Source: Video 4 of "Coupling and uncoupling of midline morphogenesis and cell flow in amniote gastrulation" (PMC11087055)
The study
The authors film large-scale cell flow in the epiblast of cultured chick embryos and test how it relates to formation of the primitive streak, the earliest midline structure, by altering Wnt/PCP signalling, cell division and the axis-inducing morphogen Vg1.

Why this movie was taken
It combines a local Vg1 source with a block of cell division. COS cells expressing control GFP (top row) or Vg1 (bottom row) were implanted at the anterior marginal zone at pre-streak stage IX-X; the white circle marks the implantation site. All embryos were treated with 100 µM aphidicolin, a DNA polymerase inhibitor used to arrest mitosis. Left panels: bright field plus lissamine-tagged oligo electroporated into epiblast cells (red), with tracking overlaid; right panels: tracking only. Magenta dots are tagged epiblast cells; cyan lines are their trajectories over 2.5 h. Arrows give anterior, posterior, left and right, and are oriented differently in the two rows. Wide-field epifluorescence, 2x objective. Printed clock 0:00:00 to 15:36:00, read as h:min:s. Scale bars 300 µm.

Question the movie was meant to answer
How do epiblast cells move when mitosis is blocked, with and without an anterior source of Vg1?

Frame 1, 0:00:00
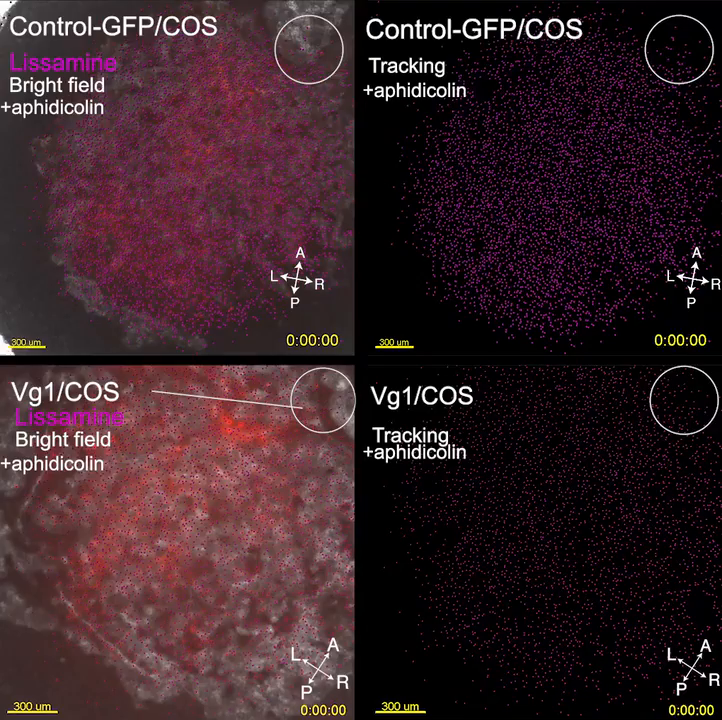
The chick epiblast is a one-cell-thick epithelial sheet spanning the disc-shaped area pellucida, and at stage IX-X it has not yet built a primitive streak. In normal embryos, Vg1 from the posterior marginal zone acts with Wnt signalling to induce Nodal in the neighbouring epiblast, and Vg1 placed elsewhere in the marginal zone can start a complete second axis [PMC4371885]. Around this time the sheet also flows in two counter-rotating whorls, the "polonaise", that converge posteriorly and run forward along the midline. Earlier work links these flows to cell intercalation, to tension at the embryo margin, and to division, which loosens junctions and lets neighbours exchange; aphidicolin has been reported to disrupt the rotation and block the streak [PMC7511600].

Here aphidicolin should stall cells in S phase and so remove mitosis, while Vg1-secreting COS cells at the anterior marginal zone offer a second axis-inducing source opposite the native one. The GFP-COS embryo shows what the native axis can do alone without division.

At time zero, lissamine-tagged cells are spread across both epiblasts, with no dense axial band to suggest a streak and none visible beside either implant. No trajectories have built up, so flow cannot yet be judged. Fewer cells are tracked in the Vg1 embryo (about 1,700 against 2,700), mainly because it is shown at 1.3 times the magnification and so less epiblast is in view.

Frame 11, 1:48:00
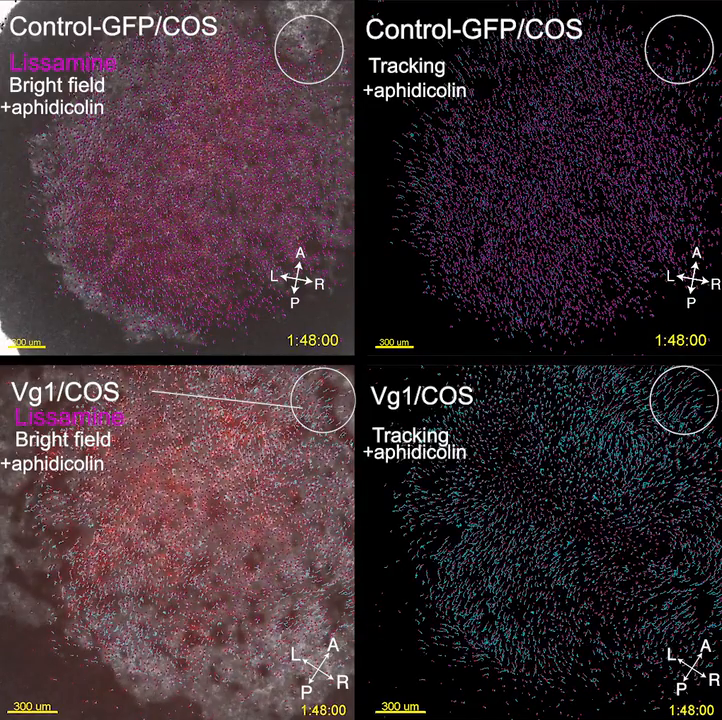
The Vg1 embryo's epiblast has begun to move collectively, while the control's is almost still. In the Vg1 embryo, cells on its left flank and on the side below the implant now head inward at up to about 10 µm/h, and neighbours share direction, so coordinated motion does not need continuous division. Aphidicolin acts in S phase, however, so cells already in G2 could still have divided early on. On the right flank, outer cells head anteriorly while those nearer the implant turn inward, so paths bend around a slow patch. This may be the start of rotational flow, but a complete whorl is not established.

The control's short central paths mostly record one small shift of the whole field in the first interval; after about 1:00 its central cells move only 2-3 µm/h. Cells at its left rim do travel outward, at roughly 13 µm/h, while the sheet inside keeps its area. That fits outward spreading of the extraembryonic rim, known as epiboly, rather than expansion of the whole disc.

Neither embryo shows a streak-like axial band, including beside Vg1. Any Nodal response there would probably still precede visible morphogenesis, and these frames do not report it.

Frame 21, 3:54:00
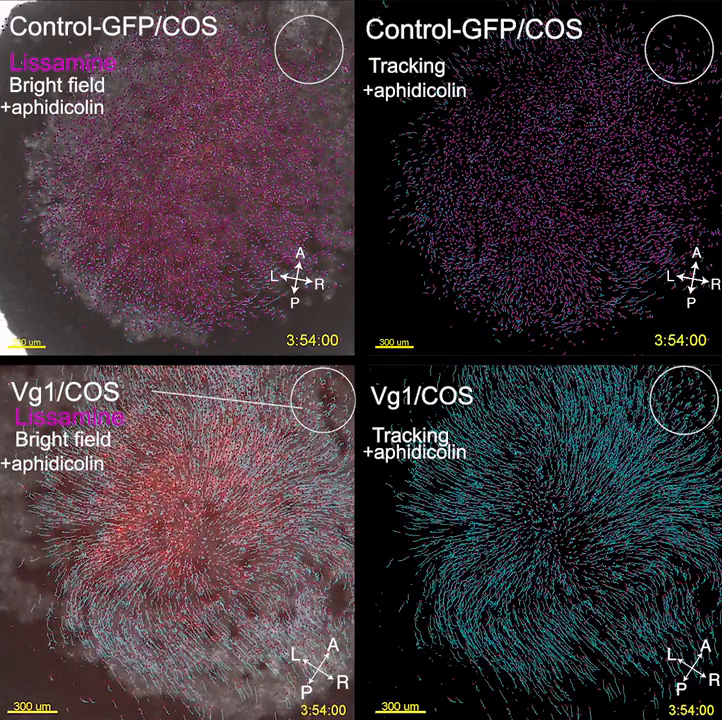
The Vg1 embryo's epiblast has shifted into much faster, sheet-wide inward flow although mitosis should be blocked. Its faster cells rise from about 10 to nearly 60 µm/h, and paths fan around a slow central region. The tagged cells are travelling inward, not spreading: a patch of central epiblast has lost about a tenth of its area since 1:48, as expected of contraction or gathering.

The flow is also directed. Cells on either side of the region below the implant converge and stream posteriorly, away from Vg1, leaving the longest paths between the implant and the centre. Right-flank cells move anteriorly and then curl inward, and posterior cells sweep toward the left, so the curved component persists although no closed pair of whorls is visible. A native polonaise would converge posteriorly and run forward, so this early stream runs the opposite way, consistent with Vg1 organising it. Cells inside the implant circle show shorter, sparser paths.

Control cells still move little centrally. Those near the posterior margin, chiefly on the right, have begun to move toward the midline and forward. Neither epiblast shows a streak-like band, so extensive flow in the Vg1 embryo precedes any visible streak.

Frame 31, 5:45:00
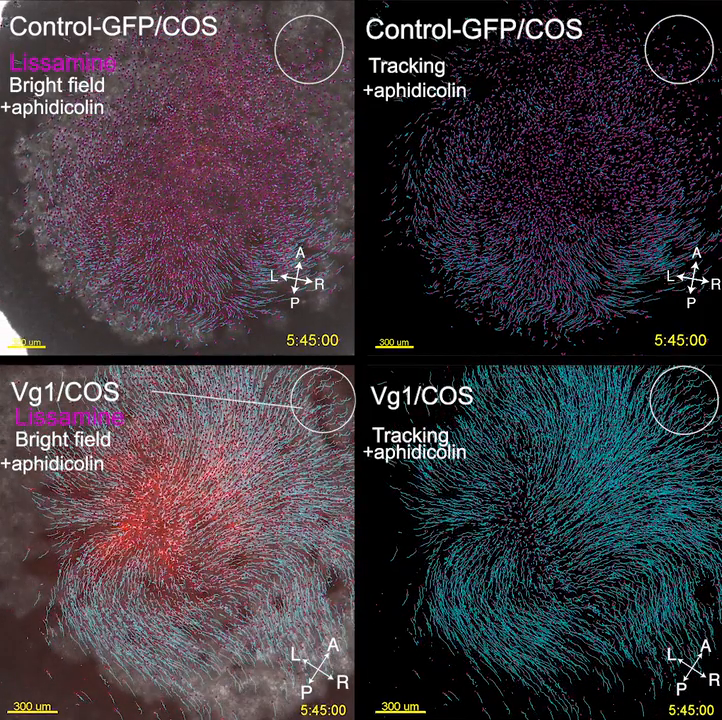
The control epiblast has now begun large-scale flow too, so the native axis can drive coordinated motion under aphidicolin, only later than in the Vg1 embryo. Right-flank cells sweep posteriorly and then toward the midline, left-flank cells do so more slowly, and cells at the posterior midline head anteriorly, while central and anterior cells barely move. These are the directions of an early polonaise, though neither whorl is closed. The mottled outer tissue still creeps outward at the left edge while the epiblast just inside it moves posteriorly and inward, so rim spreading and epiblast flow are now opposed.

In the Vg1 embryo, cells below the implant keep streaming posteriorly into the slow centre. Lissamine signal has become brighter and more compact beside that centre, which fits inward gathering, though tissue thickening or stacking could also brighten it. The curved component has strengthened: right-flank cells run anteriorly before turning into the stream, and posterior cells sweep leftward, so their paths bend sharply around the centre and rotation is more plausible. Paths within the implant circle have also lengthened, so that region has joined the flow. Neither embryo shows a clear streak, so these flows still do not depend on a visible one.

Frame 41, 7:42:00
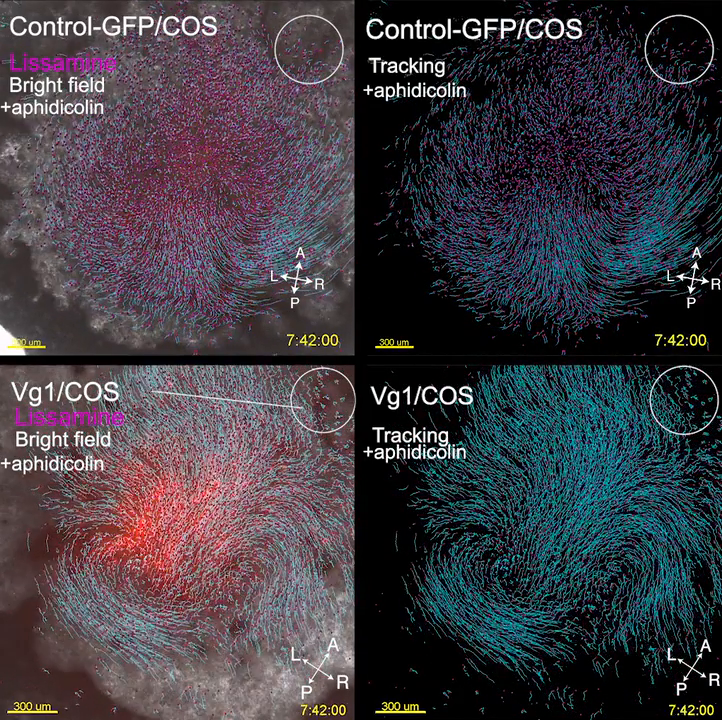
The Vg1 embryo's epiblast has reorganised from mainly radial inflow into two neighbouring whorls, so paired rotation can arise and grow under aphidicolin. Over the last hour or two the single slow centre gave way to two curled centres, one on each side of a broad stream of long paths. Cells in the stream travel posteriorly, away from the implant, at roughly 50-60 µm/h, while those on the outer flanks return anteriorly. In a connected sheet a directed stream must be balanced by such return flow. The native polonaise runs the other way along the midline, so this pair behaves like a reversed one organised from the Vg1 side, although the line joining its centres is tilted about 30° from the left-right axis. Bright lissamine tissue now overlaps the moving paths, so part of its brightening may reflect transport rather than gathering. Paths within the implant circle are short and disordered again, so that region's participation was brief, unless tracking was lost.

The control's posterior midline cells now form a straight stream running anteriorly, fed by lengthening arcs that sweep back along both flanks, strongest on the right. This looks more like a native polonaise, with open whorls. Neither embryo shows a clear streak.

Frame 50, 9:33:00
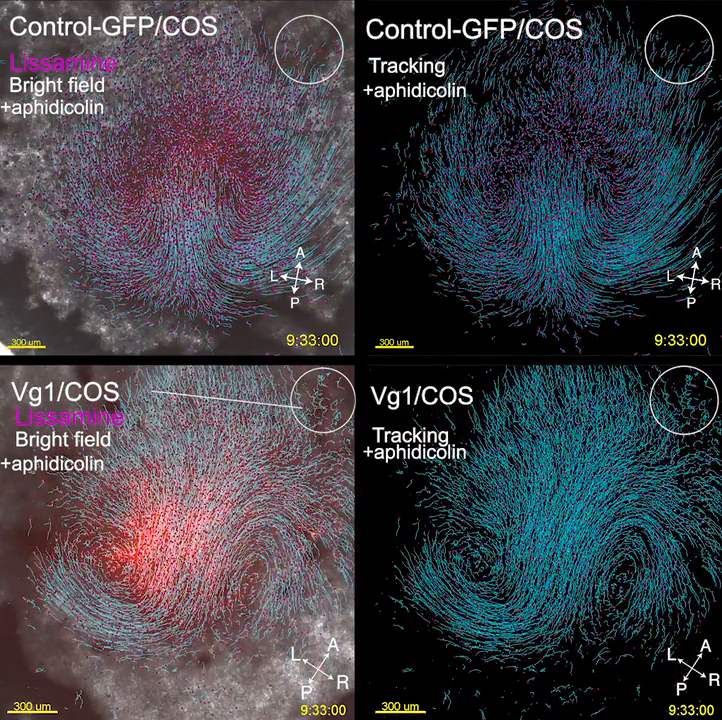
Both embryos now have paired whorls, but they turn in opposite senses. In the control, the midline stream runs anteriorly and has lengthened, and its flanking arcs curl inward around slow centres on both sides, so the native axis can organise polonaise-like flow while mitosis should be blocked. The right arc is still stronger, and anterior cells lag.

In the Vg1 embryo, the two whorls have closed into near-complete loops and moved apart as the stream between them widened and grew denser with long paths. Its centres are separated mainly left-right, and the stream runs within about 30° of the anterior-posterior axis. Cells in it travel posteriorly at roughly 50-80 µm/h, and those on the outer sides of both whorls travel anteriorly. This is the reverse of the control, so the anterior Vg1 source, rather than the native axis, is the likelier organiser. No second whorl pair has formed at the implant, where tracks remain jagged and disordered, nor is a native stream visible running forward from the posterior side.

Bright lissamine tissue now extends along the stream, probably carried by it. Neither embryo shows a clear streak, so whorls can mature without a visible one.

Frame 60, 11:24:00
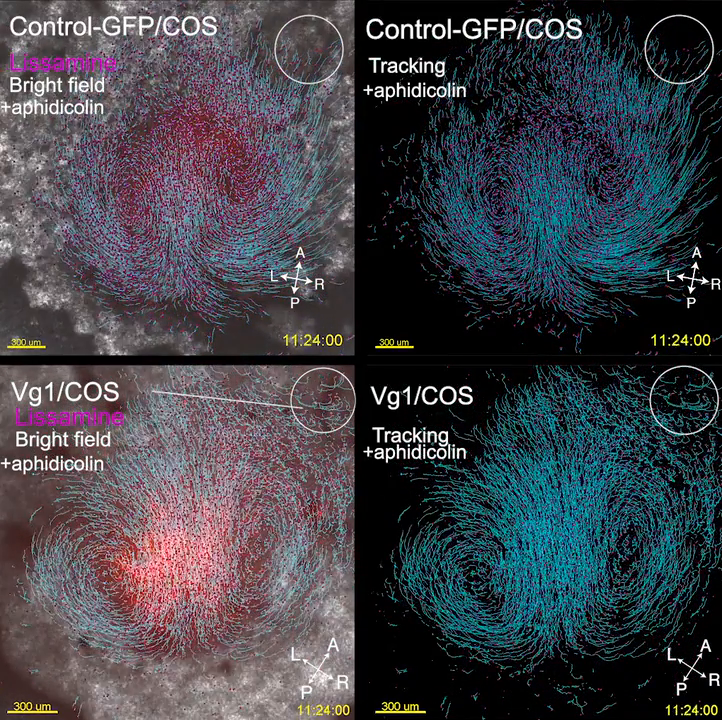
The control's native axis now drives a nearly complete polonaise while mitosis should be blocked. The midline stream reaches further anteriorly and spreads at its front, and paths coil tightly around a slow centre on each side, the left whorl more fully closed. Lissamine-rich tissue now arches around the stream's front and into the right whorl, consistent with cells being carried forward and then turned outward. Anterior cells, which lagged, now leave longer paths and move posteriorly, toward the stream's front. The sheet is shrinking as it rotates: a central patch has lost about a tenth of its area in two hours.

In the Vg1 embryo, the stream still runs posteriorly. The right whorl's centre has shifted anteriorly and both whorls have broadened, turning the whole pair, so the line between centres now lies about 40° from the left-right axis. Uneven margin tension, or a native axis pulling against the implanted one, could skew it. Paths toward the implant have become shorter and jagged, suggesting flow there is slowing or losing coordination, unless tracking is fragmenting. Several tracks inside the circle repeat one transverse curved outline, as if that patch, perhaps with the implant, had shifted as a block; they form no second whorl pair. Neither embryo shows a clear streak.

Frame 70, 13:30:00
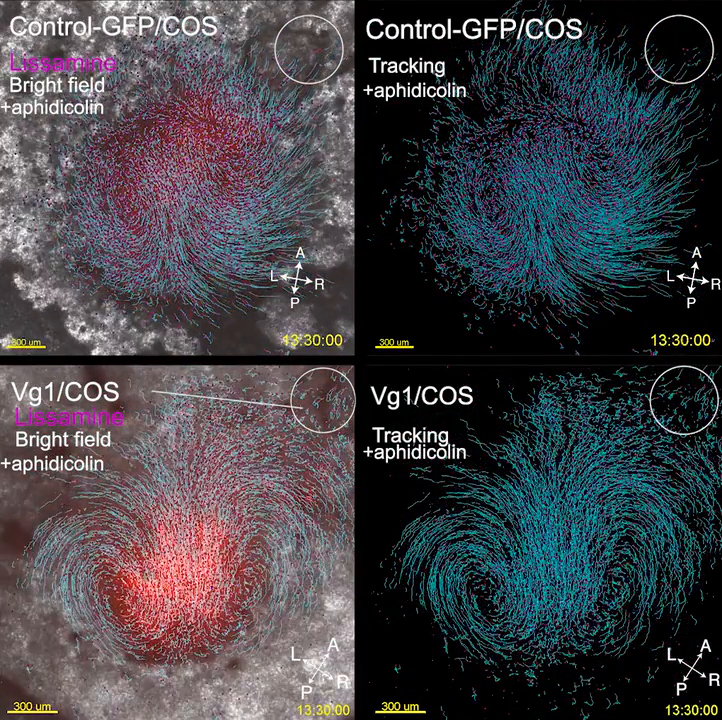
The control's polonaise is breaking up rather than closing. Its left whorl, the tighter one last time, has loosened into short, disordered paths, and the right coil has opened. Long, nearly straight paths now fan between the centre and the posterior and right margins, and the cells on them travel inward. Anterior cells also move toward the centre, so the fan reflects whole-sheet convergence, not spreading. A central patch has lost about a seventh of its area since 11:24, only slightly faster than over the preceding hours; what has changed most is that rotation is fading. Lissamine-rich tissue caps the stream's front, where paths are short, so forward flow probably stalls there.

The Vg1 embryo keeps both whorls coherent and its stream still runs posteriorly. Its right centre has moved back posteriorly and the two centres have drawn closer, narrowing the posterior stream while its anterior, upstream end fans more widely. The line between centres is now about 30° from the left-right axis, so the earlier skew partly reversed. Smoother arcs now extend toward the implant, so flow there has not lost coordination as I suggested, although paths inside the circle remain short and scattered. Neither embryo shows a clear streak, so sustained rotation has not visibly been enough to build one.

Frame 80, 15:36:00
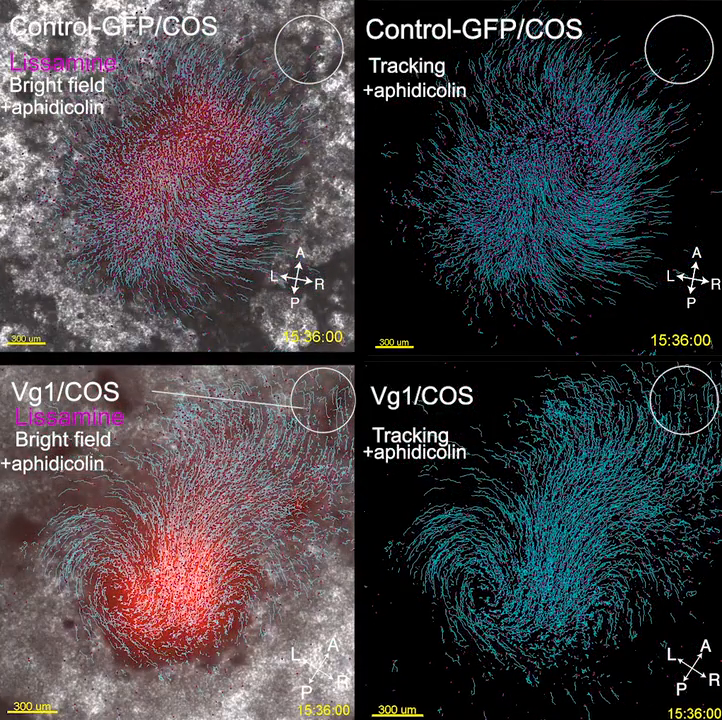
The control epiblast keeps contracting as a whole sheet while its rotation dies away. Its left whorl is gone and cells move inward from nearly every margin, though they still curve around a remnant of the right coil. The area covered by tracks has shrunk from about 4.3 to 3.8 mm² since 13:30, and the lissamine tissue looks brighter and more compact. Lost tracks could mimic some of that loss, but a central patch followed by its own cells shrinks by about a tenth as well. In other chick embryos, the size of the embryonic disc is set by myosin-driven contraction of the epiblast against the outward pull of the extraembryonic rim [PMC12137940]. Stronger contraction or loosened margin attachment could therefore be responsible; prolonged aphidicolin stress is another possibility.

The Vg1 embryo's paired rotation has also broken down, but on one side: its left whorl still coils tightly, while the right has opened over about an hour into a broad stream that enters from the implant side and runs posteriorly. Tracks inside the circle are longer and parallel but repeat the same hooked outline, so that patch has probably shifted as a block rather than joined the epithelial flow. Uneven margin traction or a weakening native counter-flow could account for the lost right whorl.

Neither embryo has a clear streak, so extensive flow under aphidicolin did not suffice to build a visible one by this time.

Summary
The epiblast is a connected sheet, so local forces at a signalling centre can drive a directed stream balanced by return flow on each side. By 1:48 the Vg1 embryo's cells were already gathering inward while the control's sheet was almost still. The Vg1 embryo had strong inward flow and a stream leaving the implant side at 3:54, paired whorls by 7:42 and near-closed loops around 9:33. The control started later, with posterior arcs at 5:45, a midline stream at 7:42 and an almost complete polonaise at 11:24. It then lost its left whorl and became mostly radial and inward by 15:36. The Vg1 embryo kept a left whorl while the right opened.

The two embryos flow in opposite directions. Control cells converge posteriorly and stream forward, as in a native polonaise. In the Vg1 embryo, cells stream posteriorly from the implant side and return anteriorly along the flanks, from 3:54 onward. Its bright lissamine tissue moved the same way, by nearly half a millimetre toward the posterior-right. Neither embryo built a clear streak.

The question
Under aphidicolin, epiblast cells still move collectively and form paired whorls with or without anterior Vg1 (control at 11:24; Vg1 embryo at 7:42 and 11:24), without a visible streak. This contrasts with earlier reports that aphidicolin disrupts the rotational flow [PMC7511600]. With anterior Vg1, flow starts about three hours earlier, rotation lasts longer, and the midline stream is reversed, so Vg1 most likely organised it. The Vg1 flow is not clearly faster overall: the control's fastest cells later reach about 85 µm/h, against roughly 50-80 µm/h in the Vg1 stream, and the Vg1 embryo is shown at 1.3 times the magnification. Mitosis and streak markers are not shown, and each condition is one embryo. In the study's companion movie without drug, a Vg1 embryo also streams posteriorly from the implant and has two streaks outlined at 18:06, and its control has one at 17:54. Both times are after this movie ends, so the missing streaks here could partly reflect the shorter recording.

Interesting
1. The Vg1 embryo's flow began hours before the control's. Vg1 may speed the build-up of tissue tension, but embryo stage could differ. Confidence is low to moderate. Stage-matched replicates with varied Vg1 dose, plus myosin imaging or laser cuts, would test this.

2. Only one pair of whorls appeared despite two possible sources, and it had the polarity expected of the implanted one. The anterior source may start first and overpower the native flow. Dominance over flow need not mean loss of the native axis, because the undrugged Vg1 embryo shows a similar stream yet has a posterior streak outlined later. Confidence is high for the reversed direction and low for the mechanism. Nodal and Brachyury staining, and removal of the posterior margin, would separate mechanical dominance from signalling inhibition.

3. The control's sheet shrank steadily from about 6:00, and this continued as rotation faded: a central patch lost about a quarter of its area between about 11:40 and 15:20. The undrugged control shrank by similar but smaller steps during its early polonaise and then nearly stopped. Contraction against the spreading rim is therefore normal [PMC12137940], but its persistence may reflect missing new cells, altered margin tension or drug stress. Confidence is high for inward motion and low for its cause, with one embryo on each side. Cell-area and thickness measurements, margin imaging, death markers and drug washout would test it.

